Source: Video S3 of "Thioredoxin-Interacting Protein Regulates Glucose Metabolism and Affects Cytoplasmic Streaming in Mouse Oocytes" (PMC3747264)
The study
The authors inject double-stranded RNA against Txnip into immature mouse (ICR) oocytes at the germinal vesicle (GV) stage and follow in vitro maturation, using time-lapse imaging, glucose uptake and lactate assays, and spindle staining. Normally the GV breaks down, the oocyte passes through metaphase I, and release of the first polar body marks progression to metaphase II.

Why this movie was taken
Txnip was already known to influence glucose uptake and lactate production, so the authors tested extra lactate by itself. These are control oocytes, without Txnip RNAi, cultured in M16 medium with five times the lactate. Companion movies show control oocytes (Video S1) and Txnip RNAi oocytes (Video S2). Single panel, greyscale transmitted light, ten oocytes, no fluorescent marker. The methods give one image every 5 min for 16 h in an incubator at 37°C; no clock or scale bar is visible in the frames supplied.

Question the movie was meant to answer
Does high lactate alter the appearance or movement of the oocyte cytoplasm during in vitro maturation, and if so, how?

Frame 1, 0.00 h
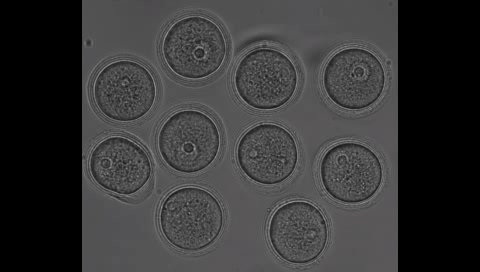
These are fully grown mouse oocytes, stripped of cumulus cells and each enclosed by its zona pellucida. In the ovary, cAMP and PKA keep CDK1 inactive and hold them in prophase I. Once that inhibition lifts in culture, CDK1 normally dissolves the GV, usually within a few hours. A spindle then assembles, moves to the cortex with the help of actin, and the oocyte expels a small polar body. Mouse oocytes use glucose poorly and depend on pyruvate. Lactate can enter through monocarboxylate transporters and be oxidised to pyruvate, so a fivefold excess could shift NADH/NAD⁺ balance and intracellular pH. It may also raise osmolarity if not compensated, so any effect need not be purely metabolic.

At the start, most of the ten oocytes still look GV-stage: a round nucleolus is evident in many, often off-centre, with a faint nuclear outline around some. One oocyte in the upper row shows no clear nucleolus, probably because it lies out of the focal plane, although early GV breakdown is possible. The cytoplasm is evenly granular, with organelles and inclusions providing the contrast, and no polar body is clearly visible. One oocyte sits in a distorted zona with a widened gap on one side, a pre-existing difference to remember when judging later shape changes.

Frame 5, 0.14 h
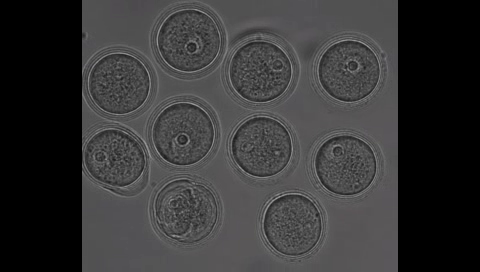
One oocyte in the lower row is degenerating while still at the GV stage. Its smooth cytoplasm develops a cleft and pulls away from the cell edge at about 0.07 h, and by 0.14 h it has become an irregular, coarse mass inside a zona that keeps its size. A round, nucleolus-like body is still visible, so this is not polar body extrusion. The abruptness suggests failure of the plasma membrane or cortex, with loss of ion balance and coagulation of the contents. Osmotic or acid stress from the lactate could contribute, but so could handling damage, and one oocyte in ten cannot separate them.

The other nine keep smooth outlines and fine granularity, with no clear cytoplasmic response. The upper-row oocyte that lacked a nucleolus now shows one, so its GV was out of focus rather than breaking down. Nucleoli have faded from view in the upper-left and lower-right oocytes; focus or GV movement could explain this, so GV breakdown remains unproven.

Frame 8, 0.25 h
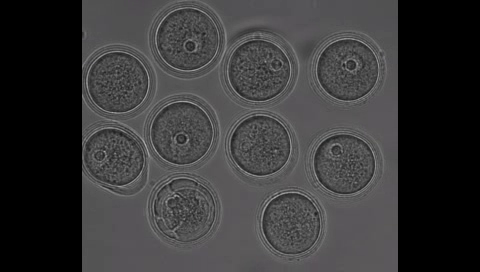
The dying oocyte is collapsing further, while its neighbours remain in prophase arrest. Its granular contents have condensed into a tighter clump, opening clear spaces against the old cell boundary, with thin strands still bridging to it on one side. This probably reflects coagulating cytoplasm pulling away from remnants of cortex and membrane, rather than an organised actomyosin contraction, though these images cannot tell the two apart. The rounded nucleolus-like body persists at the edge of the clump, and the zona still holds its size, as expected of an extracellular glycoprotein coat that does not depend on a living cell.

In the other nine, the fine granules rearrange slightly without clumping or streaming in one direction. Actin-driven vesicle motion normally stirs this cytoplasm, but small focus changes could look similar. Seven of these nine still show a nucleolus, faint in the central oocyte, so high lactate has produced no shared cytoplasmic response yet.

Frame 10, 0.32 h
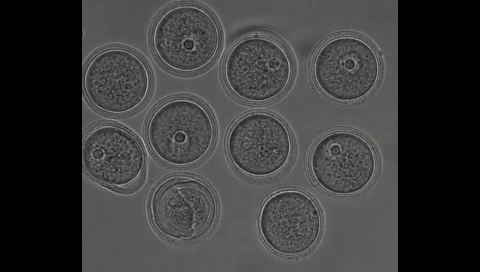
The dying oocyte is now rearranging its contents rather than simply clumping tighter. The strands that tied the granular mass to the old cell boundary have gone. The mass now sits inside a smoother, rounded rim, with a ragged fold or cleft running through it. Probably the attachments gave way and the coagulated cytoplasm settled into a rounder form, perhaps with water redistributing through leaky membranes. That suits passive disintegration better than a sustained cortical contraction, but a change of depth within the mass could contribute. The nucleolus-like body is still discernible, though paler, so some nuclear material is outlasting the cell's organisation. The change appears in a single step, so its true speed is unresolved.

The other nine keep intact outlines, and the same seven still show nucleoli at nearly unchanged positions, consistent with continued prophase arrest. Their granules have reshuffled locally without collective flow or clumping. Collapse therefore remains confined to one oocyte, which argues against a uniform, immediate toxic effect of lactate.

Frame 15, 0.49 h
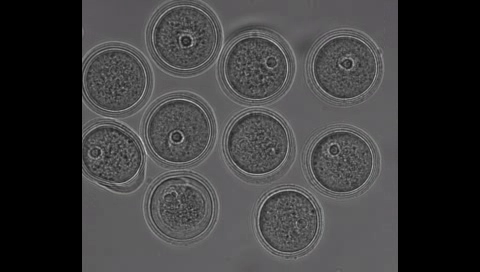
The dying oocyte's contents are rounding into a single mass, so they still behave partly as a fluid. The long ragged cleft shortens by 0.42 h and by 0.49 h only a short wedge remains beside the nucleolus-like body, while granules fill a central disc inside a broad, clear rim. Probably water and soluble material have separated from the denser organelles across a failing membrane. The cleft's rapid change suggests a fold in the membrane or at the surface of the mass rather than a crack through rigidly coagulated cytoplasm. A smaller round body sits beside the nucleolus-like one, perhaps a vacuole or a nuclear fragment.

The bottom oocyte shows a faint nucleolus again, so its earlier disappearance was not GV breakdown. Eight of the nine intact oocytes now display one, which fits continued prophase arrest. Granules look coarser in the uppermost oocyte, but focus could explain this. High lactate still produces no shared clumping or directed streaming.

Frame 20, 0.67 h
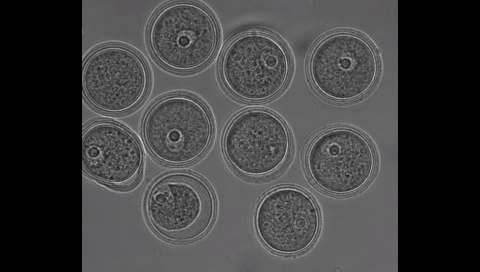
The dying oocyte's contents have drawn into a compact, sharp-edged body pressed against one side of the zona, with a clear crescent opposite. Most of this shift occurs in one step between 0.53 and 0.56 h, and the edge then sharpens. The body spans roughly four-fifths of the original cell diameter, implying about half its volume if spherical, so water and solutes have probably left the granular material. The smooth border could be a surviving or resealed membrane, or just the surface of a cohesive gel. The wedge-shaped cleft beside the still visible nucleolus-like body is now sharper, as if the mass had contracted around a fold.

The other nine keep round, undamaged cytoplasm. Nucleoli are clearer in the central and bottom oocytes, and a faint ring in the upper-left one may be its missing nucleolus. Prophase arrest therefore persists in at least eight, with no shared cytoplasmic response to lactate; their slightly altered granularity could be focus.

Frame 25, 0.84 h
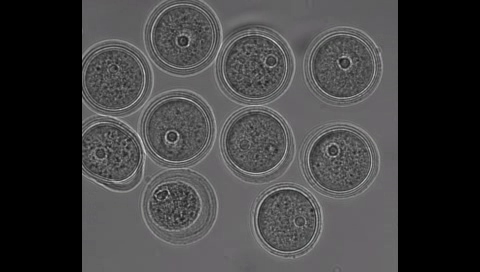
All nine intact oocytes now show a nucleolus, since the faint ring in the upper-left one has sharpened, which supports continued prophase arrest with no shared response to lactate. In the oocyte with the distorted zona, the nucleolus moves inward by roughly a tenth of the cell's width between 0.77 and 0.84 h and loses contrast. Actin-driven vesicle motion can push a mouse GV toward the cell centre, but movement of the nucleolus within the GV, or a slight roll of the oocyte, would look similar. The GV border is too indistinct to decide.

The dying oocyte does not shrink noticeably further. By 0.74 h its cleft is no longer visible and its body is rounder, so the mass has probably resettled or turned. The nucleolus-like body looks smaller and more angular inside a sharp-edged pocket, perhaps a shrunken nuclear remnant or a vacuole, which makes its nucleolar identity less certain. Coarser granules and a rougher edge suggest continuing disorganisation, though focus may contribute.

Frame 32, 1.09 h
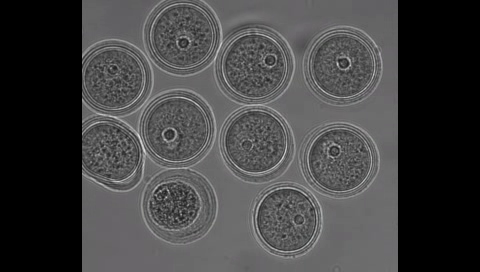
The oocyte in the distorted zona is probably the first to leave prophase arrest. Its nucleolus drifts slightly further inward by 0.91 h, then is gone at 0.98 h and stays absent through 1.09 h, with granular cytoplasm where it lay. In mouse oocytes, CDK1 activation dismantles the nuclear lamina and nucleolus at about the same time, so GV breakdown would explain this abrupt loss. Focus is the main alternative, because nucleoli that vanished earlier in other oocytes came back. Its outline stays intact, unlike the dying cell's.

The other eight intact oocytes still show nucleoli, consistent with continued arrest; the upper-left one fades and returns, so that change was not GV breakdown. Their granules reshuffle without shared clumping or streaming. If the first breakdown is real, high lactate has not prevented meiotic resumption.

The dying oocyte keeps its reduced size, but its pocketed round body becomes fragmented and harder to distinguish from coarse granules, suggesting further internal breakdown.

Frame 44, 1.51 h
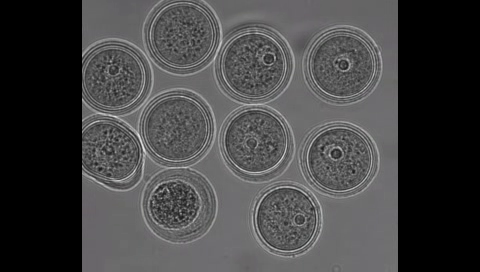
Two more oocytes probably undergo GV breakdown, which suggests that CDK1 is switching on cell by cell. In the uppermost oocyte the nucleolus becomes smaller and less regular at 1.16-1.23 h, then vanishes by 1.30 h. In the one below it, beside the central oocyte, a sharp nucleolus vanishes in the same step, leaving a pale, granule-poor patch that fades by 1.51 h, probably as organelles mix into former nucleoplasm. A focus shift could explain the shared timing, but neither nucleolus returns and six others stay visible. The oocyte in the distorted zona still lacks a clear nucleolus, strengthening the earlier reading of GV breakdown.

The central oocyte's nucleolus drifts slightly inward, consistent with actin-driven GV centring. Granules look coarser in several cells, especially in the distorted zona, but no directed streaming appears. High lactate has therefore probably not blocked meiotic resumption.

The dying oocyte stays about the same size, but its pocketed body is no longer distinguishable.

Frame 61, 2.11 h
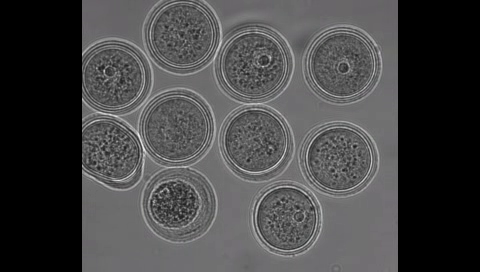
Meiotic resumption is spreading through the group. The central oocyte probably undergoes GV breakdown: its nucleolus pales at 1.61 h and is gone by 1.72 h. It leaves a granule-poor patch that gradually fills by 2.11 h, as expected if organelles enter former nucleoplasm once the lamina is dismantled. The oocyte to its right may follow. Its nucleolus travels about a fifth of the cell's width, passing the cell centre by 2.00 h, then disappears by 2.11 h; with only one frame of absence, focus remains possible. Its travel could reflect actin-driven GV movement or the nucleolus shifting inside the GV.

The three earlier losses persist, strengthening those GV breakdown calls. Four oocytes still show nucleoli and probably remain in prophase. Their staggered timing suggests each crosses its own CDK1 threshold, despite high lactate. Granules look coarser and more separated in some cells, perhaps through organelle clustering, but without directed streaming. The dying oocyte is essentially unchanged.

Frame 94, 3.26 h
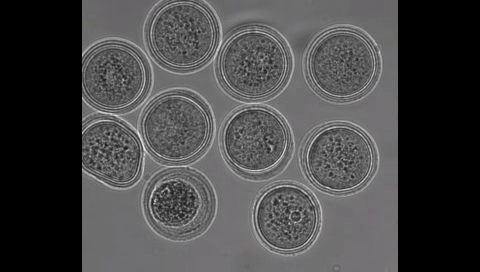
Meiotic resumption is now nearly complete. In the two right-hand oocytes of the upper row, nucleoli shrink and become irregular at 2.25-2.32 h, then vanish together by 2.35 h. The upper-left nucleolus drifts toward the cell centre and remains visible to 2.95 h, but is gone by 3.02 h. It leaves a pale central patch encircled by darker granules through 3.26 h, probably organelles gathering around released chromosomes and forming microtubules. Earlier losses persist, including the oocyte right of the central one, so eight of nine have probably undergone GV breakdown; the bottom oocyte still shows its nucleolus.

The oocyte in the distorted zona bulges into its zona gap from about 2.5 h, nearly closing it by 3.26 h. Cortical tension is known to fall as mouse oocytes progress through meiosis (PMC8987233), so softening is plausible, though swelling or rolling could look similar. A bright-and-dark granule cluster near the central oocyte's edge becomes clearer, its identity unknown. No directed streaming is evident, and the dying cell is unchanged.

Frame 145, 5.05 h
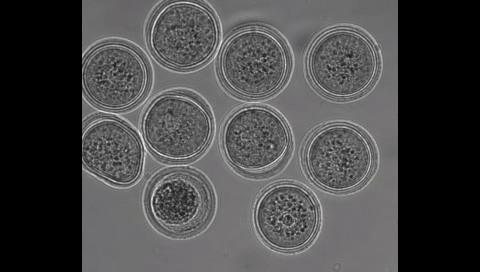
Eight oocytes are probably now in prometaphase I, and their organelles are regrouping around what is likely a forming spindle. In the upper-left oocyte, the granule-poor patch fills by about 4.14 h and coarse granules stay concentrated centrally, leaving a finer outer zone. The far upper-right oocyte goes from evenly fine to centrally clustered, with its granules reshuffling more than in any neighbour. In other mouse oocytes mitochondria gather around the meiosis I spindle (PMC6959240), but this contrast cannot identify them, and focus may contribute.

The bottom oocyte still holds its nucleolus, which moves inward mostly before 4.14 h and then stays near the centre, ringed by granules. This suggests actin-driven GV centring that has reached its endpoint, with prophase arrest persisting.

A bright-and-dark patch still marks the central oocyte's edge. That cell and its left neighbour flatten along one side, opening crescents under the zona. Cortical softening could explain this; control oocytes flatten in the same way before dividing, so it is probably a normal part of meiosis I, with rolling as an alternative. No polar body or directed streaming appears.

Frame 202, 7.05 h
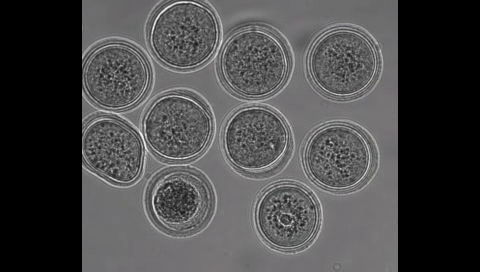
Eight oocytes are probably building and aligning their meiosis I spindles, a slow phase that changes little from outside. In mouse oocytes, chromosomes take hours to attach stably before APC/C triggers anaphase, so the lack of a polar body by 7.05 h does not show that lactate delays them. Coarse granules stay concentrated centrally in the upper-left and far upper-right oocytes but reshuffle from frame to frame. In the central oocyte's left neighbour they gather off-centre at times, without steady travel, so spindle migration cannot be inferred. Its one-sided flattening persists, as does the central oocyte's.

The bottom oocyte still holds its nucleolus near the centre, with a clearer pale surround and granules packed around it. This probably reflects organelles crowding an intact GV, so it remains arrested or very delayed. Its granules also begin to hold their places from one image to the next, the first sign of slowing cytoplasm.

The bright-and-dark patch at the central oocyte's edge remains, the dying cell is unchanged, and no directed streaming appears.

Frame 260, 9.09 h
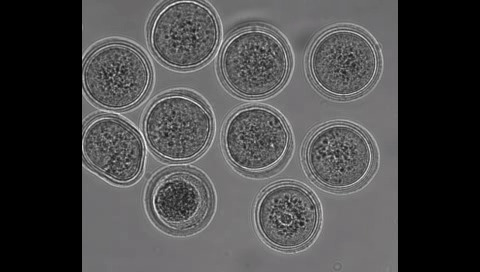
Most of the maturing oocytes are still probably in meiosis I, with organelles settling around spindles that cannot be seen directly. In the oocyte with the distorted zona, granules that were widespread at 7.05 h become denser toward one end from about 8.42 h, leaving the opposite side finer by 9.09 h. This could be organelles accompanying a spindle moving toward the cortex, although cell rolling or focus would look similar. Dark clumps in the uppermost oocyte and the central oocyte's left neighbour form and loosen again, suggesting reversible organelle clustering rather than progressive coagulation.

The bottom oocyte's cytoplasm has almost stopped moving: by about 8.8 h its granules keep their places between images, while those of the eight maturing cells still reshuffle. Its nucleolus stays near the centre within this fixed granule ring, supporting continued GV arrest. Motors starved of ATP or a stiffened cytoplasm could both explain the stillness.

No polar body is evident. The earliest maturing cell is only about 8 h past probable GV breakdown, so this is not clearly late, although control oocytes began extruding theirs at about 7.5 h of recording. The dead cell is essentially unchanged.

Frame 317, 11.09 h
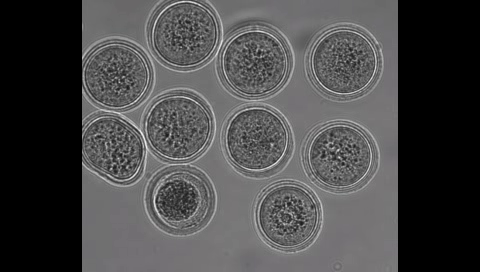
The cytoplasm of the maturing oocytes is slowing down. At 9.09 h their granules still change places from one image to the next, but by 11.09 h most patterns persist between images, with the far upper-right oocyte and the central oocyte's left neighbour slowing first and the oocyte right of the central one lagging. Because cells slow at different times, focus or recording quality cannot explain it. Actin- and motor-driven stirring is probably failing, through lack of ATP, loss of the cytoplasmic actin network or stiffening; this movie cannot separate them.

The slowing leaves organelles lopsided in some cells. In the central oocyte's left neighbour, coarse granules favour the side facing the distorted-zona oocyte from about 9.75 h, and the distorted-zona oocyte keeps its own toward one end. Spindle migration could have produced this, though rolling or focus could too. The central oocyte rounds up, narrowing its crescent.

The bottom oocyte, already almost still, retains its central nucleolus and granule ring. No oocyte has divided, whereas nine of ten control oocytes had a polar body by 9.8 h. GV breakdown came later here, so delay is not yet certain for every cell.

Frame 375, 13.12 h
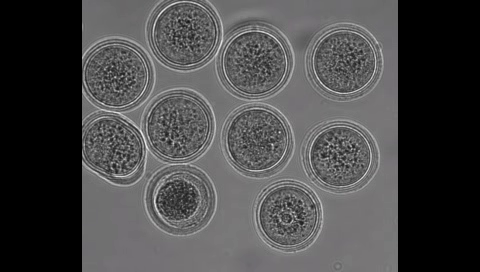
Granule movement has nearly stopped in most living oocytes by 13.12 h. Granules that changed places within minutes earlier now keep their positions, and only the oocyte right of the central one still loosens its coarse clumps visibly. These cells keep intact membranes and round outlines, unlike the one that collapsed, so the stillness is probably an active process failing rather than lysis. Exhausted ATP, lost actin-driven stirring or a gelled cytoplasm are all possible.

The oocyte in the distorted zona withdraws from its bulge: a slow retreat since about 9 h speeds up from about 12.2 h, and the crescent is wide by 13.12 h. The central oocyte has also rounded up and largely closed its earlier crescent. Cortical stiffening would explain both, though volume loss or rolling could look similar.

No polar body is visible. This first oocyte broke down its GV about 12 h ago, whereas all ten controls had extruded a polar body by about 11.5 h of recording, after losing their nucleoli early. Delay or metaphase I arrest is therefore becoming plausible for the earliest cells. The bottom oocyte keeps its nucleolus and granule ring, so GV arrest continues.

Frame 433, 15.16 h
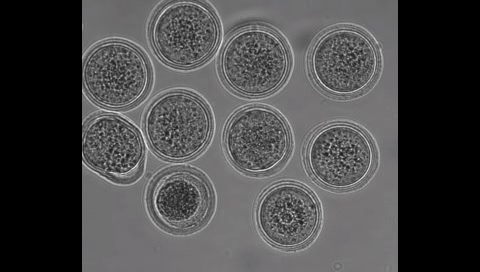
The eight maturing oocytes probably remain in meiosis I, since none shows a polar body by 15.16 h, roughly 12-14 h after apparent GV breakdown. Control oocytes in the same study needed no more than about 11.5 h, and polar bodies are unlikely to be hidden in all eight, so delay or metaphase I arrest becomes more likely. A spindle checkpoint still restraining APC/C could explain it, but so could cells too short of energy to divide.

Their cytoplasm is almost stationary. Granule patterns now largely survive for two hours, whereas earlier they were scrambled over such an interval. The coarse granules in the central oocyte's left neighbour stay lopsided because they hardly move. Only slow settling remains, most in the oocyte right of the central one.

The oocyte in the distorted zona keeps rounding away from its bulge without dividing, so slow cortical stiffening or volume loss fits better than anaphase. Shallow dents and flattening also appear along the edges of the central and uppermost oocytes, through local cortical change, slight shrinkage or rolling. The bottom oocyte retains its nucleolus and granule ring, consistent with continued GV arrest.

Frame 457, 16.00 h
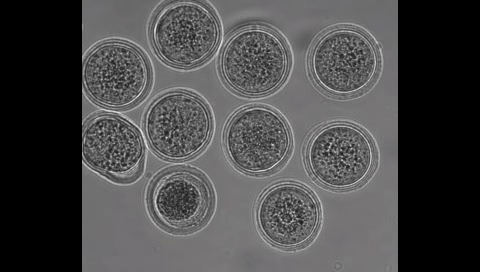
The recording ends with no visible sign of meiosis I completing. None of the eight maturing oocytes shows a polar body by 16.00 h, roughly 13-15 h after apparent GV breakdown, although all ten control oocytes extruded one by about 11.5 h. That strengthens the case for delay or metaphase I arrest. Without a spindle label, failed spindle assembly, a sustained checkpoint and failed cytokinesis cannot be separated. The bottom oocyte keeps its nucleolus and granule ring, so it probably never left prophase.

The living cytoplasm is now nearly motionless: over the last 0.84 h coarse granules keep almost the same arrangement in every oocyte, including the lopsided one beside the central cell. The distorted-zona oocyte's crescent barely changes, so its rounding has nearly stopped, and the uppermost oocyte's edge stays slightly dented. Control oocytes still move their cytoplasm at this stage, so the stillness is not simply what maturing oocytes do late in culture. Whether lactate itself, its osmotic or acid load, or failing metabolism stopped the movement cannot be told from these images.

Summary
Fully grown oocytes leave prophase I when CDK1 activation dissolves the GV. They then build and move a spindle, and normally expel a polar body. One oocyte degenerated from about 0.07 h, and its contents condensed inside an intact zona. Nucleoli disappeared from eight of the other nine oocytes at different times, from about 0.98 h in the distorted-zona oocyte to 3.02 h in the upper-left one. Because they did not return, each probably underwent GV breakdown. The bottom oocyte's nucleolus instead moved inward and stayed central to 16.00 h, so it probably remained in prophase.

Coarse granules gathered centrally or to one side and reshuffled for the first 8-9 h. They then slowed cell by cell and were nearly motionless in most oocytes by 12-13 h, first in the GV-stage bottom oocyte (about 8.8 h) and last in the oocyte right of the central one (about 13.4 h). The distorted-zona oocyte filled its zona bulge between 2.5 and 3.5 h and withdrew mainly after 12.2 h. No polar body was visible at 16.00 h, 13-15 h after probable GV breakdown. In the control movie all ten oocytes that could be followed had one by about 11.5 h, so meiosis I was probably delayed or arrested here, although no spindle was imaged.

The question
Yes, by comparison with the control movie, in two ways. Appearance: most oocytes in high lactate carried coarse, dark, clustered granules, whereas most control oocytes stayed finely granular; Txnip RNAi oocytes were coarse too. Movement: granules reshuffled early without obvious directed streaming, then almost stopped. The similarity of each granule pattern between images 5 min apart (1 means no change) rose from about 0.8-0.9 at 2.5-9 h to 0.97-1.0 after about 13 h, close to the dead oocyte, while controls stayed near 0.85-0.97 late in culture. The late state resembles most Txnip RNAi oocytes, which were nearly still for much of their movie and whose streaming the authors call retarded.

High lactate is therefore associated with coarse cytoplasm and a progressive loss of movement. Early movement was not measurably slower than in controls, but images 5 min apart miss fast flow, and fine control cytoplasm is harder to follow. Part of the apparent coarsening in the first hour coincides with drift and focus settling, and some cells were coarse from the start. The movies are separate batches, so cause is not proven; osmolarity and pH were not shown to be matched. Lactate did not prevent probable GV breakdown in eight oocytes.

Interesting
1. The bottom oocyte developed coarse granules and stopped moving while apparently still GV-stage, before the cells that had resumed meiosis. Loss of movement may therefore not depend on reaching metaphase I. I am confident of the pattern in this one cell, not its cause. Oocytes held in prophase with milrinone, in normal or high lactate matched for osmolarity and pH, with an ATP sensor and an actin reporter, would test this.

2. Coarse granules alone do not block division: one control oocyte was coarse from the start, yet its granules kept moving and it extruded a polar body. Movement may therefore predict maturation better than texture, but this is one cell. Imaging every few seconds, scored against later polar body extrusion, would test it.

3. The distorted-zona oocyte spread into its bulge, then rounded up without dividing as its granules slowed. Cortical tension may have fallen and recovered without anaphase. The shape change is clear, but swelling, shrinkage or rolling could contribute. Micropipette aspiration, volume measurement and a myosin-II reporter would separate these.

